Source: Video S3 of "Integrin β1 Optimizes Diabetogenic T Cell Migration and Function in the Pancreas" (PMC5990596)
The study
The authors use intra-vital 2-photon microscopy in anaesthetised mice to study how diabetes-causing T cells move in the pancreas. InsHA-mCherry hosts, whose beta cells express influenza haemagglutinin (HA) and mCherry, are sub-lethally irradiated, then given naïve HA-specific CD8+ (Clone 4-GFP) and CD4+ (HNT-CFP) T cells.

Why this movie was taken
To view T cells together with extracellular matrix (ECM) fibres near blood vessels, at day 8 after transfer, before hyperglycaemia. No blocking antibody or peptide is mentioned for this movie. Green, GFP (CD8+ T cells); blue, CFP (CD4+ T cells); white, second harmonic generation (SHG), a label-free signal from ECM fibres. Both panels show the same recording: left with SHG, right with SHG turned off so that cells beneath it can be seen. Lines mark an ECM-rich space between vessels; circles mark cells picked out by the authors. Field 280 × 280 µm, 87 µm Z-projection; 21 min in 43 frames, about 30 s apart; clock at lower left, apparently in minutes.

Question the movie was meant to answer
How do T cells move, if at all, in relation to the ECM fibres and the space between vessels?

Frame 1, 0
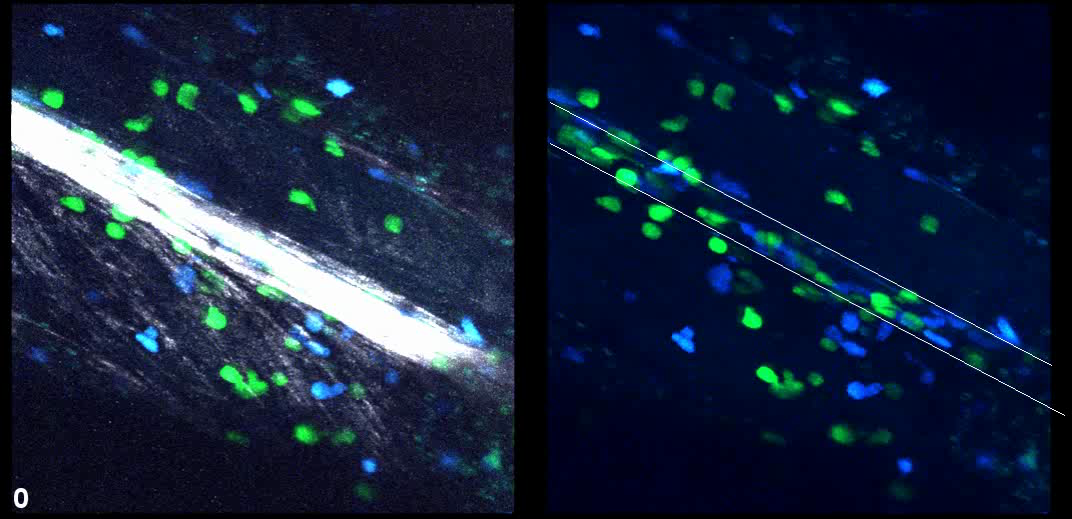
At day 8, before hyperglycaemia, HA-specific effector T cells have already infiltrated this pancreas. After transfer, naïve Clone 4 CD8+ and HNT CD4+ cells would be expected to meet beta-cell HA on antigen-presenting cells, probably in the pancreatic lymph node, then divide and enter the tissue from blood. Once out of the vessels, they must search through matrix for antigen. T cells crawl by actin-driven protrusion and myosin contraction, and fibres can guide, support or obstruct them.

Here a dense cable of SHG-positive matrix, most likely fibrillar collagen, runs between vessels that are themselves unlabelled, while finer, looser fibres fan out on one side. With SHG off, GFP+ CD8+ and CFP+ CD4+ cells appear crowded along this roughly 20 µm-wide space, many of them stretched parallel to the fibres. Cells outside it are more scattered and often rounder, though a few have tails or sit in small clusters. The alignment suggests that the space shapes or channels the cells, but the 87 µm projection can superimpose cells and fibres from different depths.

One frame cannot separate crawling from lodging. The recording will test whether cells travel along this corridor, in one direction or both, and whether those outside behave differently.

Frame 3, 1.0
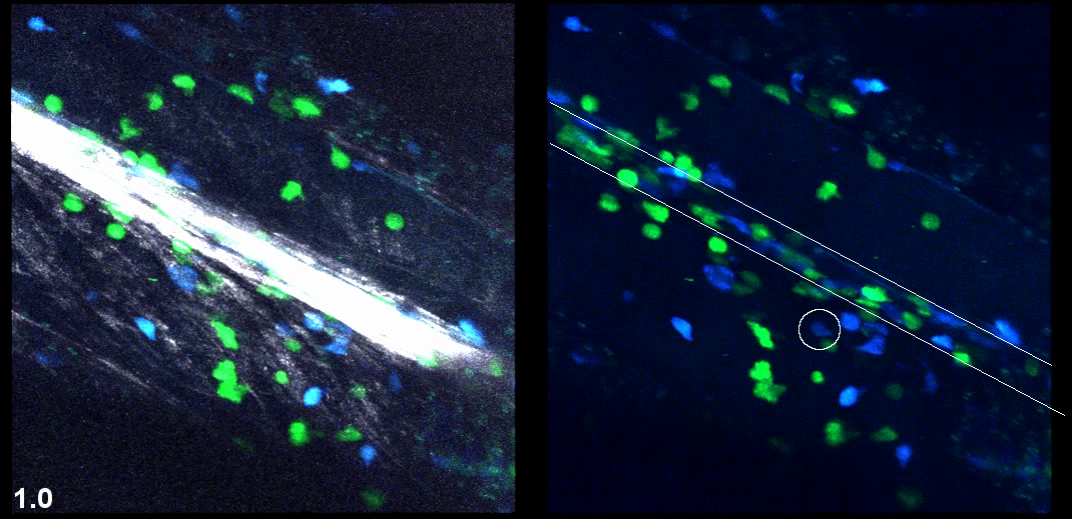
Many T cells are actively crawling, inside and outside the corridor, while the SHG cable stays in place, so this motion is not tissue drift. Several move about 6–10 µm in a minute, a speed typical of amoeboid T cell migration in other tissues. On the open side, a GFP+ CD8+ cell advances with its tail behind and then rounds up as the tail shortens. A CFP+ CD4+ cell among the looser fibres likewise draws its extended part into a compact body. Probably actin-driven protrusion leads and myosin contraction retracts the rear.

Inside the corridor, a preferred heading is already visible: at least four CD8+ cells shift about 6–7 µm along the fibres toward the end where bright CD8+ cells are most crowded. It is not a rule, because another CD8+ cell glides roughly 10 µm the opposite way along the open-side edge. The fibre axis is therefore used in both directions from the start, with one favoured. CD4+ headings are harder to read in the crowd.

Movement is uneven: the bright CD8+ cells at the crowded end and some round ones near the cable hardly move, perhaps because they are paused or engaged. The faint, circled CD4+ cell moves about 7 µm away from its CD4+ neighbours, remaining outside the corridor.

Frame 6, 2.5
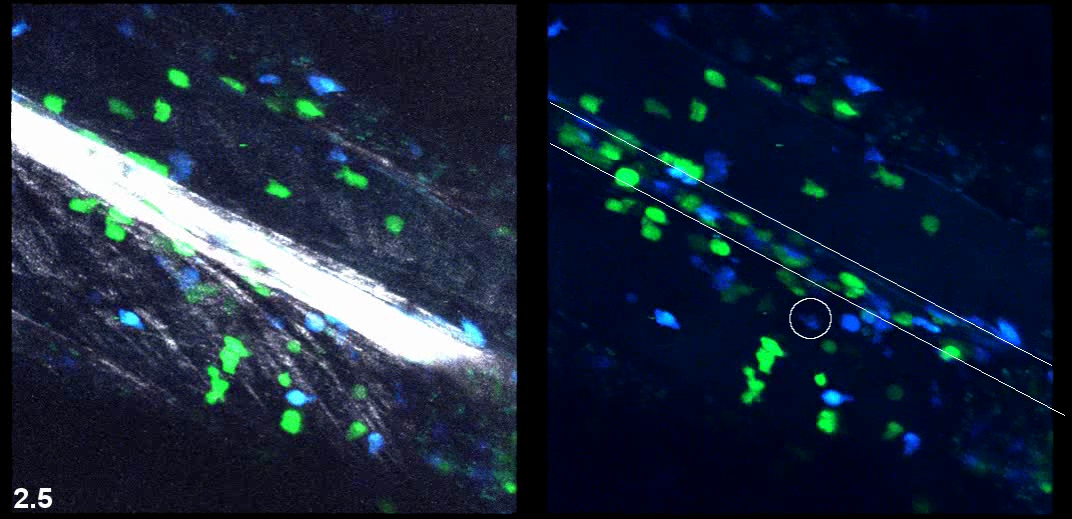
Inside the ECM-rich space, T cells keep crawling along the fibres, and the heading toward the CD8+-crowded end now clearly includes both subsets. In the middle stretch, a CFP+ CD4+ cell and at least three GFP+ CD8+ cells advance that way, roughly 10–17 µm in 1.5 min (about 7–11 µm/min). The SHG cable and round cells just outside it barely shift, so neither drift nor bulk tissue movement explains this. Both subsets taking one path suggests a shared physical guide, with aligned matrix probably favouring protrusion along its axis. A chemokine gradient could add the direction. The flow is not uniform: CD8+ cells clustered farther along the space advance little, and the CD8+ cell on the open-side edge keeps going the other way, about 10 µm, so neighbours a few cell widths apart can read the same axis oppositely.

Outside, headings are more mixed. A tailed CD4+ cell moves away from its tail, while the circled one creeps only about 6 µm. Two CD8+ cells converge until they touch; whether they interact or merely overlap in projection is unclear. Another CD4+ cell elongates and reaches the corridor's edge, possibly entering.

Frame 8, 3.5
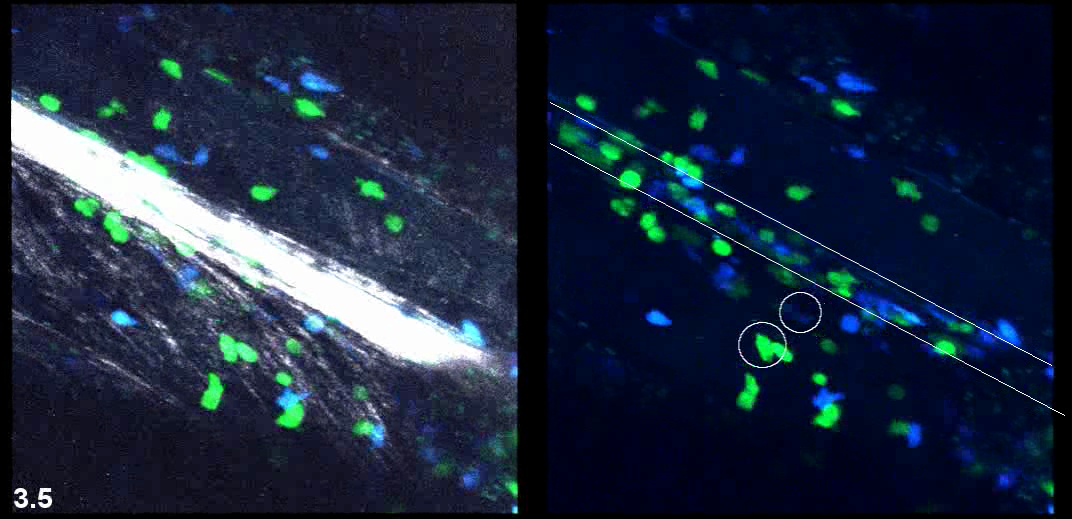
Both T cell subsets keep streaming along the ECM-rich space, and the prevailing heading holds. In the middle stretch, two GFP+ CD8+ cells and a CFP+ CD4+ cell crawl on toward the crowded CD8+ end, about 6–11 µm in one minute, and another CD4+ cell farther back covers a similar distance the same way. The one clear exception persists: the CD8+ cell on the open-side edge moves a further 8–12 µm against them. A small CD8+ cell in the middle stretch stays put, as do round cells just outside, so the cells are probably moving individually, each switching between crawling and pausing. Persistence along the axis, in whichever direction, fits guidance by aligned matrix, but does not identify what sets the direction.

Outside, neighbouring CD8+ cells move in opposite directions across the open side, about 9 and 13 µm, consistent with less constrained search. Among the loose fibres, the CD8+ cluster breaks up: a gap opens between its upper and lower cells, making prolonged contact there unlikely. Nearby, a CD4+ cell loses its tail and meets a CD8+ cell, at least in projection. The faint circled CD4+ cell creeps on and dims, perhaps changing depth.

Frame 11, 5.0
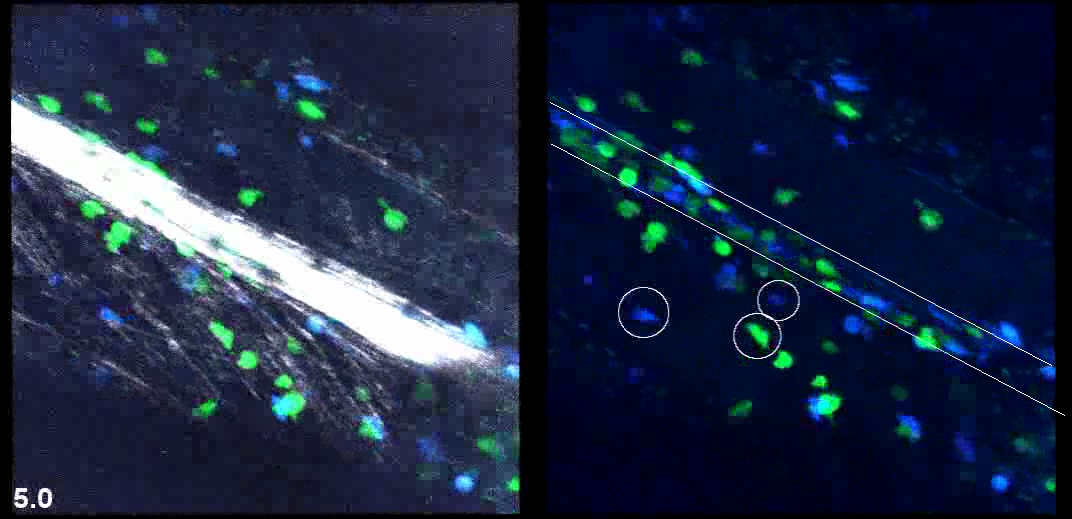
The fibre-parallel heading now extends beyond the ECM-rich space. Among the looser fibres, three circled cells crawl roughly parallel to the corridor stream: the faint CFP+ CD4+ cell covers about 14 µm in 1.5 min, while a second CD4+ cell and a GFP+ CD8+ cell each advance about 8 µm. The CD8+ cell draws out along the fibres and separates from its neighbour, so that contact was brief. Sparse aligned fibres may therefore also guide cells, though a shared chemokine cue could do the same.

Inside the space, two overlapping CD8+ cells resolve into separate spindles as both move 8–12 µm with the stream. Another small CD8+ cell and a round one at the margin remain parked.

Guidance is not universal. Another CD8+ cell in the loose matrix moves away from the corridor and dims, probably leaving the imaged depth. On the open side, a CD4+ cell travels against the stream, and a fast CD8+ cell (about 14 µm/min) reaches another, at least in projection. A CD4+–CD8+ pair stays together throughout, possibly a genuine contact.

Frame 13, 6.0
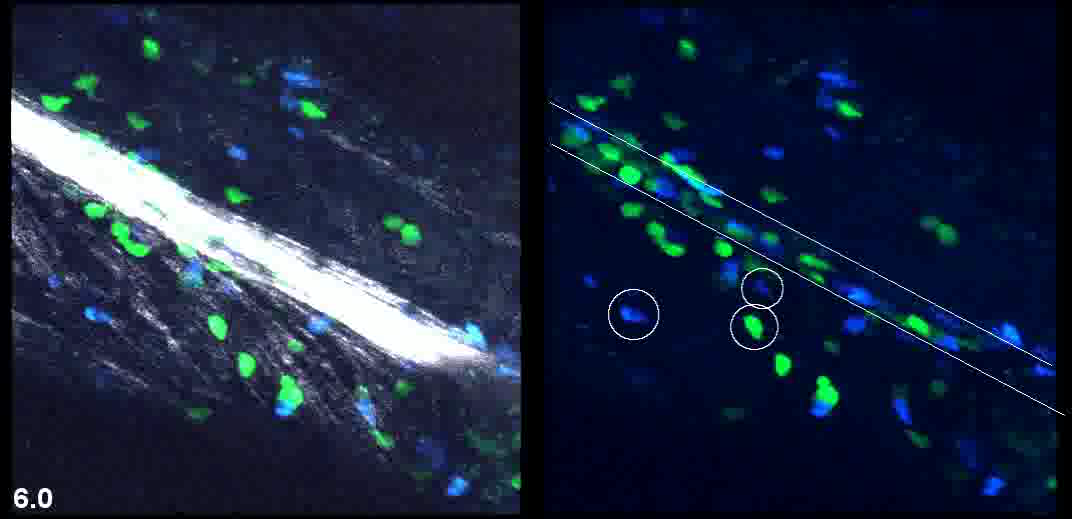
The stream along the ECM-rich space continues with the same heading. In its middle stretch, the two GFP+ CD8+ spindles crawl another 6–10 µm in a minute, while a CFP+ CD4+ cell and a brighter CD8+ cell farther back each cover about 9 µm. A round CD4+ cell just outside barely moves.

Among the looser fibres, the faint circled CD4+ cell advances about 11 µm and the other two only about 5 µm, so cells sharing a heading still set their own pace. Against that trend, one of two CD8+ cells at the corridor margin extends or moves the opposite way along the cable, so fibre direction probably offers an axis without dictating polarity.

Encounters differ in length. The two CD8+ cells that met on the open side are distinguishable again within a minute, and a CD4+–CD8+ pair in the loose matrix separates as its CD4+ cell elongates. Another such pair holds while its CD8+ cell reaches a third, parked CD8+ cell; probably these cells have a shared stop signal, such as local antigen, or simply overlap.

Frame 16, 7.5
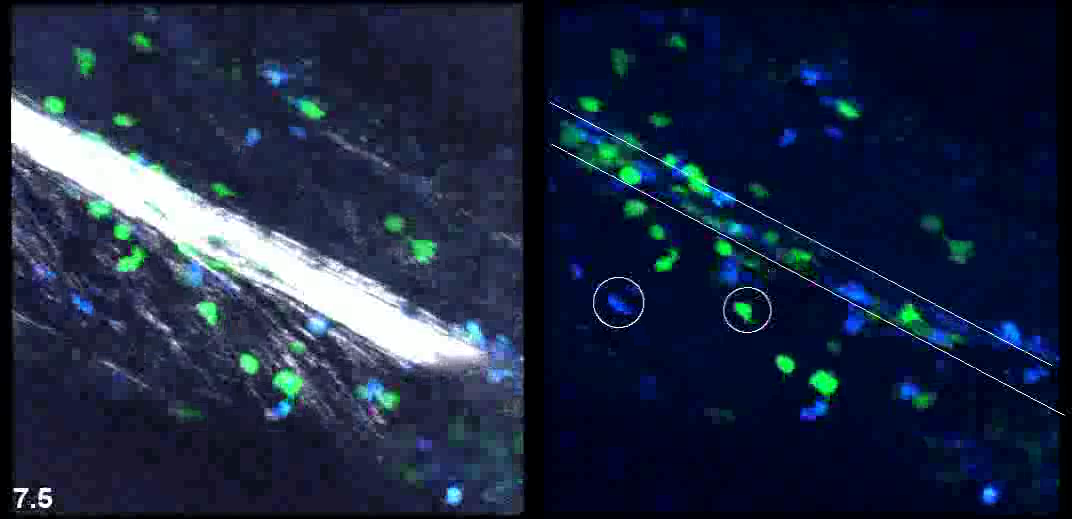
Traffic in the ECM-rich space slows and stays two-way. The leading GFP+ CD8+ spindle of the middle stretch and a brighter CD8+ cell farther back each advance only about 7–10 µm toward the crowded end, while a CFP+ CD4+ cell, emerging from beneath stationary CD8+ cells there, shifts roughly 10 µm against them. Counter-movers so far include both a CD8+ and a CD4+ cell, but they remain a minority. The matrix therefore seems to supply an axis, with each cell's polarity choosing between two directions that are not equally favoured.

Among the looser fibres, the circled CD4+ and CD8+ cells keep their heading (about 9 and 11 µm). The faint CD4+ cell comes up against a larger, stationary CD4+ cell beside the corridor, where the two can no longer be told apart, so whether it stops, touches or passes at another depth is unclear. The CD8+ cell that had set off along the margin now turns away from the cable, separating from its neighbour.

On the open side, one CD8+ cell darts about 7 µm in 30 s, then slows, still joined to its stationary partner by a thin strand, probably a stretched tail. In the loose matrix, a CD4+ cell retracts its long tail as a CD8+ cell approaches, and they meet, at least in projection.

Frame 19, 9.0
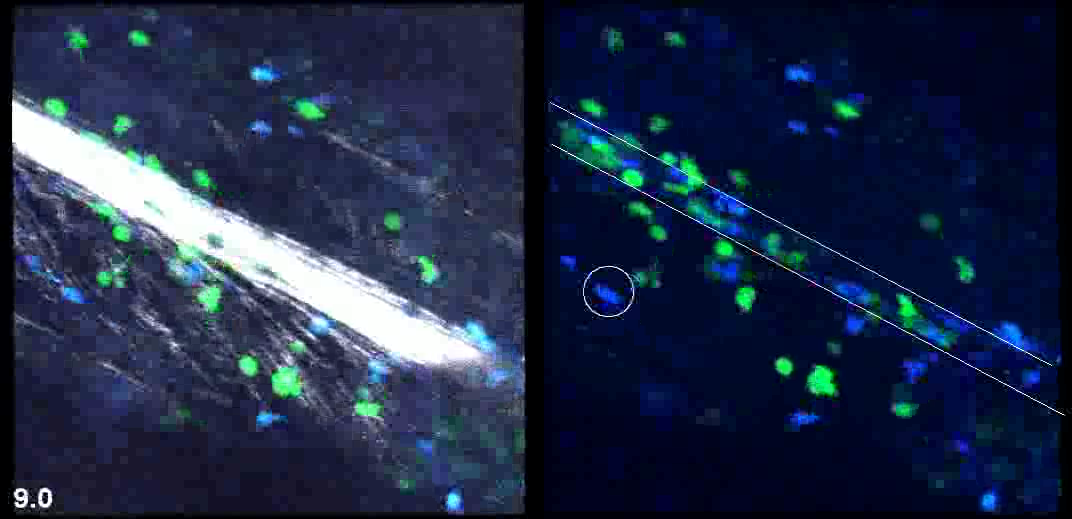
T cell contacts outside the ECM-rich space are mostly dissolving, so these effectors look more like searchers than cells held by antigen. In the loose matrix, the CFP+ CD4+ cell paired with the large, parked GFP+ CD8+ cell stretches and leaves by about 10 µm. The CD4+–CD8+ pair beside another parked CD8+ cell also splits, its members moving roughly 10 and 13 µm apart, which weakens the earlier shared-stop idea. On the open side, the fast CD8+ cell frees itself: it elongates, turns and becomes compact as the strand to its neighbour disappears, as expected when a stretched tail detaches and retracts.

Fibre-parallel crawling persists beside the cable, where a CD8+ cell covers about 13 µm, and at the circled CD4+ cell (about 8 µm). The formerly circled CD8+ cell instead turns toward the cable. The CD8+ cell that left the corridor margin moves about 9 µm farther out, dims, probably changing depth, and ends close to the circled CD4+ cell. Fibres bias paths without trapping cells. Inside the corridor, net movement is modest, and crowding prevents secure tracking.

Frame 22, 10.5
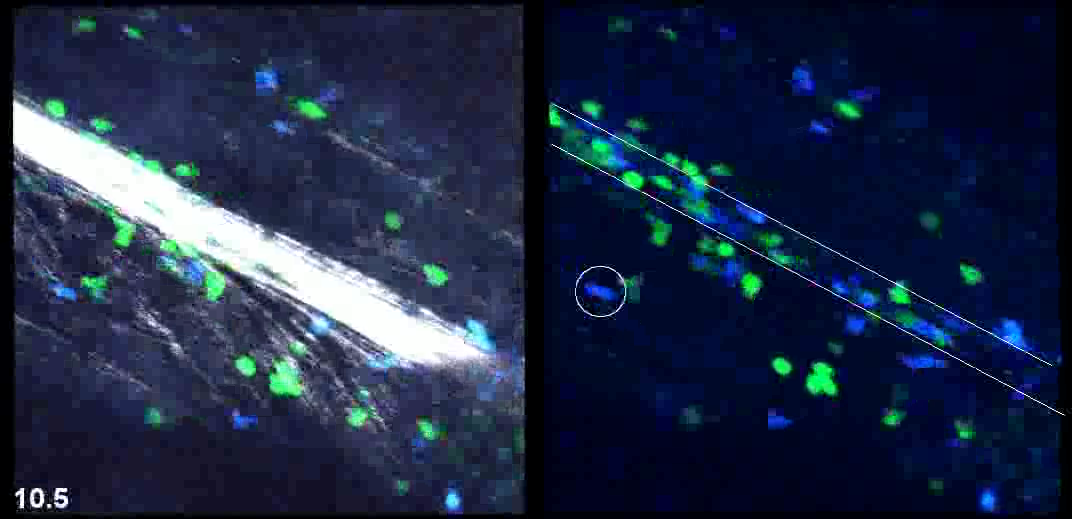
T cells outside the ECM-rich space now form new contacts as well as leaving old ones, so the earlier dissolution was probably one phase of continual turnover. A GFP+ CD8+ cell elongates and moves about 7 µm until it nearly touches the circled CFP+ CD4+ cell, which creeps only about 4 µm. At the corridor margin, two CD8+ cells become continuous as the rear one stretches toward its neighbour, away from the crowded end. Whether either encounter carries signals cannot be told from projected proximity.

On the open-side edge of the cable, two other CD8+ cells glide about 9–11 µm toward the crowded end, showing again that one fibre axis supports both headings. Matrix is not binding on direction: another CD8+ cell crawls about 8 µm toward the cable, and a CD4+ cell in the loose matrix travels about 12 µm away from the parked CD8+ cluster. That cluster barely moves, possibly held by antigen or confinement. Elsewhere a CD8+ cell brightens into view, probably from another depth.

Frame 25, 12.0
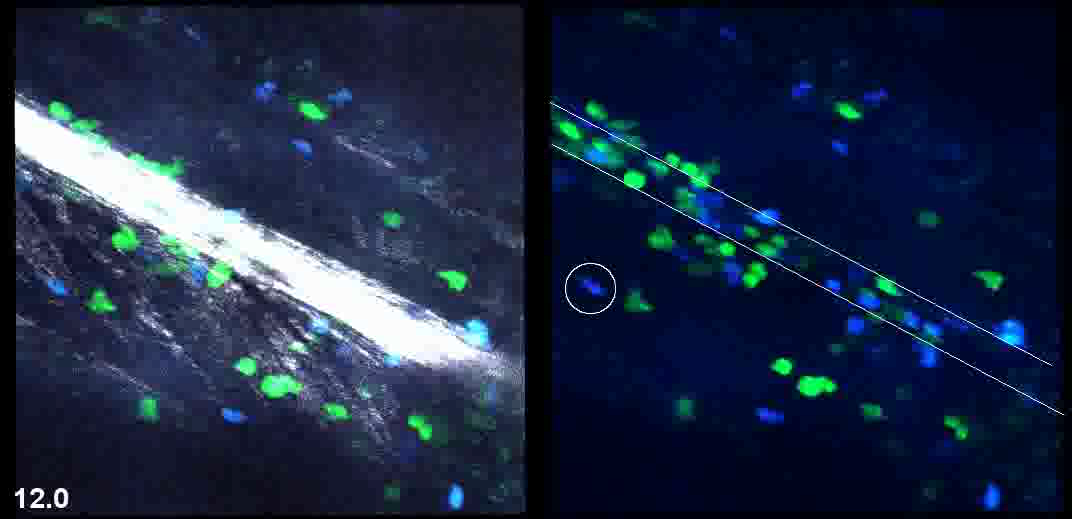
T cells along the ECM-rich space keep moving both ways, so the two-way traffic seen earlier persists. In the middle stretch, a bright GFP+ CD8+ cell crawls about 9 µm toward the crowded end in 1.5 min, while a CFP+ CD4+ cell advances roughly 6–9 µm the opposite way. Two CD8+ cells on the open-side edge also move toward the crowded end, closing on cells ahead. The aligned fibres still offer a path without fixing direction.

Outside, the near-contact at the circled CD4+ cell ends: the CD8+ cell turns away by about 10 µm as the CD4+ cell creeps on about 6 µm. Across the cable, another CD4+ cell leaves a parked CD8+ cell by about 15 µm. Such brief encounters fit continued searching.

The parked CD8+ cluster stays together but is not inert. Its upper lobe folds down and the group flattens, so its cells probably remain motile while confined or loosely held, perhaps by local antigen; this movie shows no antigen to test that.

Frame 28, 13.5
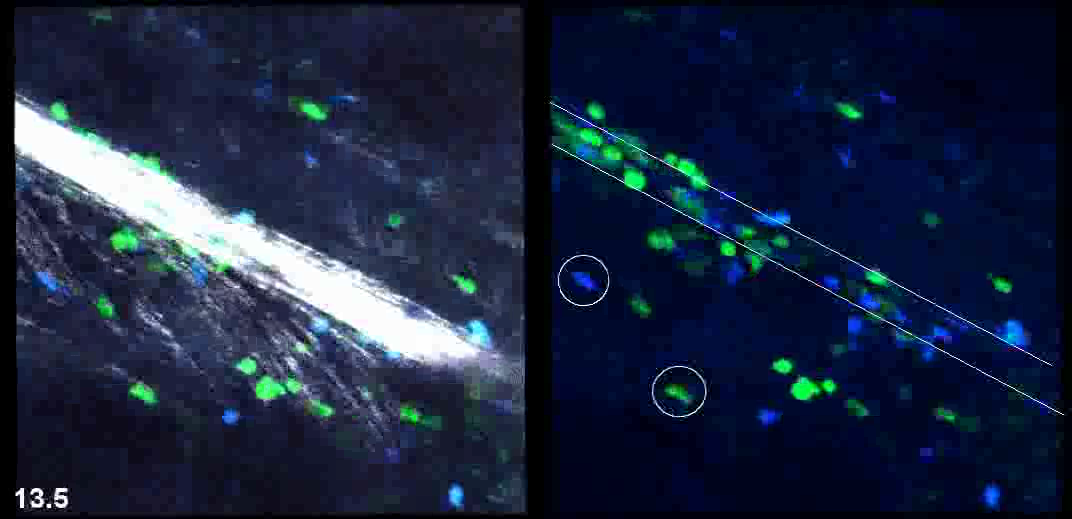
GFP+ CD8+ cells in the loose matrix now fall in with the fibre-parallel heading already taken by the circled CFP+ CD4+ cell, so guidance by sparse fibres looks shared by both subsets. The newly circled CD8+ cell, compact before, moves about 8–10 µm and stretches into a spindle; two others farther back advance about 7–9 µm toward the same side, while the CD4+ cell creeps about 5 µm. Such stretching probably reflects a cell polarising as it leaves a slow phase. A shared chemokine cue remains possible.

The parked CD8+ cluster loosens: one member draws out to a narrow neck, then stands apart, so those cells remain motile and any hold is weak. Beside the cable, another CD8+ cell narrows and shifts about 7 µm to its edge, perhaps slipping under or between fibres.

Two-way traffic persists in the ECM-rich space. A CD8+ cell moves about 7 µm toward the crowded end and a CD4+ cell roughly 6–8 µm the opposite way. A bright CD8+ cell that has just come in from beyond the imaged field crawls about 13 µm through the crowded end itself, against the prevailing heading, so the crowding does not stop every cell there.

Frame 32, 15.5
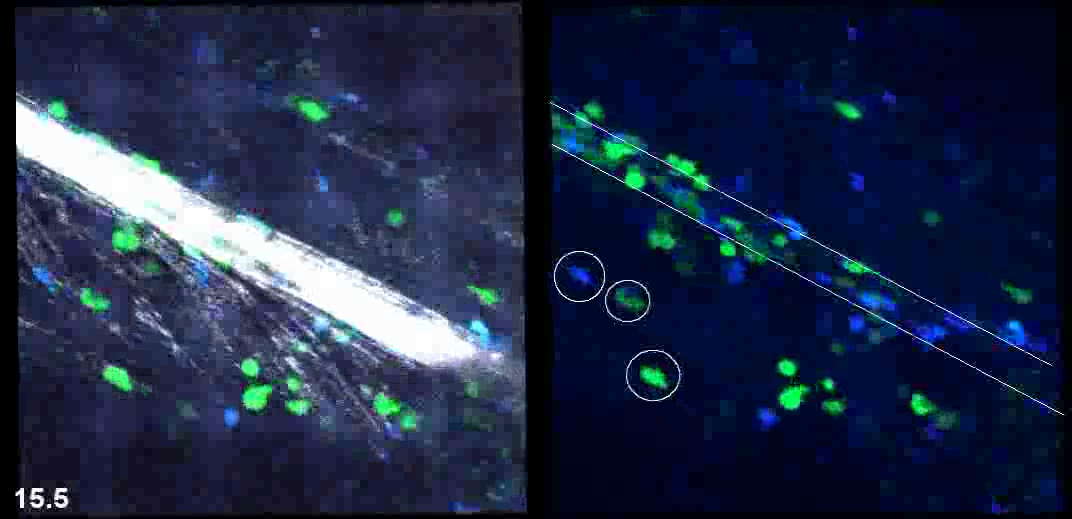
T cells in the loose matrix keep following a fibre-parallel heading, but each switches between crawling and pausing on its own schedule. The first circled GFP+ CD8+ cell covers about 16 µm in 2 min while shortening from a spindle. A second, newly circled CD8+ cell hardly moves for the first minute, then stretches and advances about 7 µm, probably as it repolarises. The circled CFP+ CD4+ cell creeps about 4 µm. Two CD8+ cells farther back travel about 13–15 µm the same way, and one slows on reaching the parked cluster. There, the neck between two cells disappears as the larger one rounds up, so the cluster exchanges members as well as loosening.

Traffic in the ECM-rich space stays two-way: a CD8+ cell moves about 14 µm toward the crowded end and a CD4+ cell about 11 µm the other way. On the open side, a CD8+ cell crawls about 13 µm away from the crowded end, while a CD4+ cell approaches the cable. A shared tissue-wide cue therefore cannot by itself explain all headings.

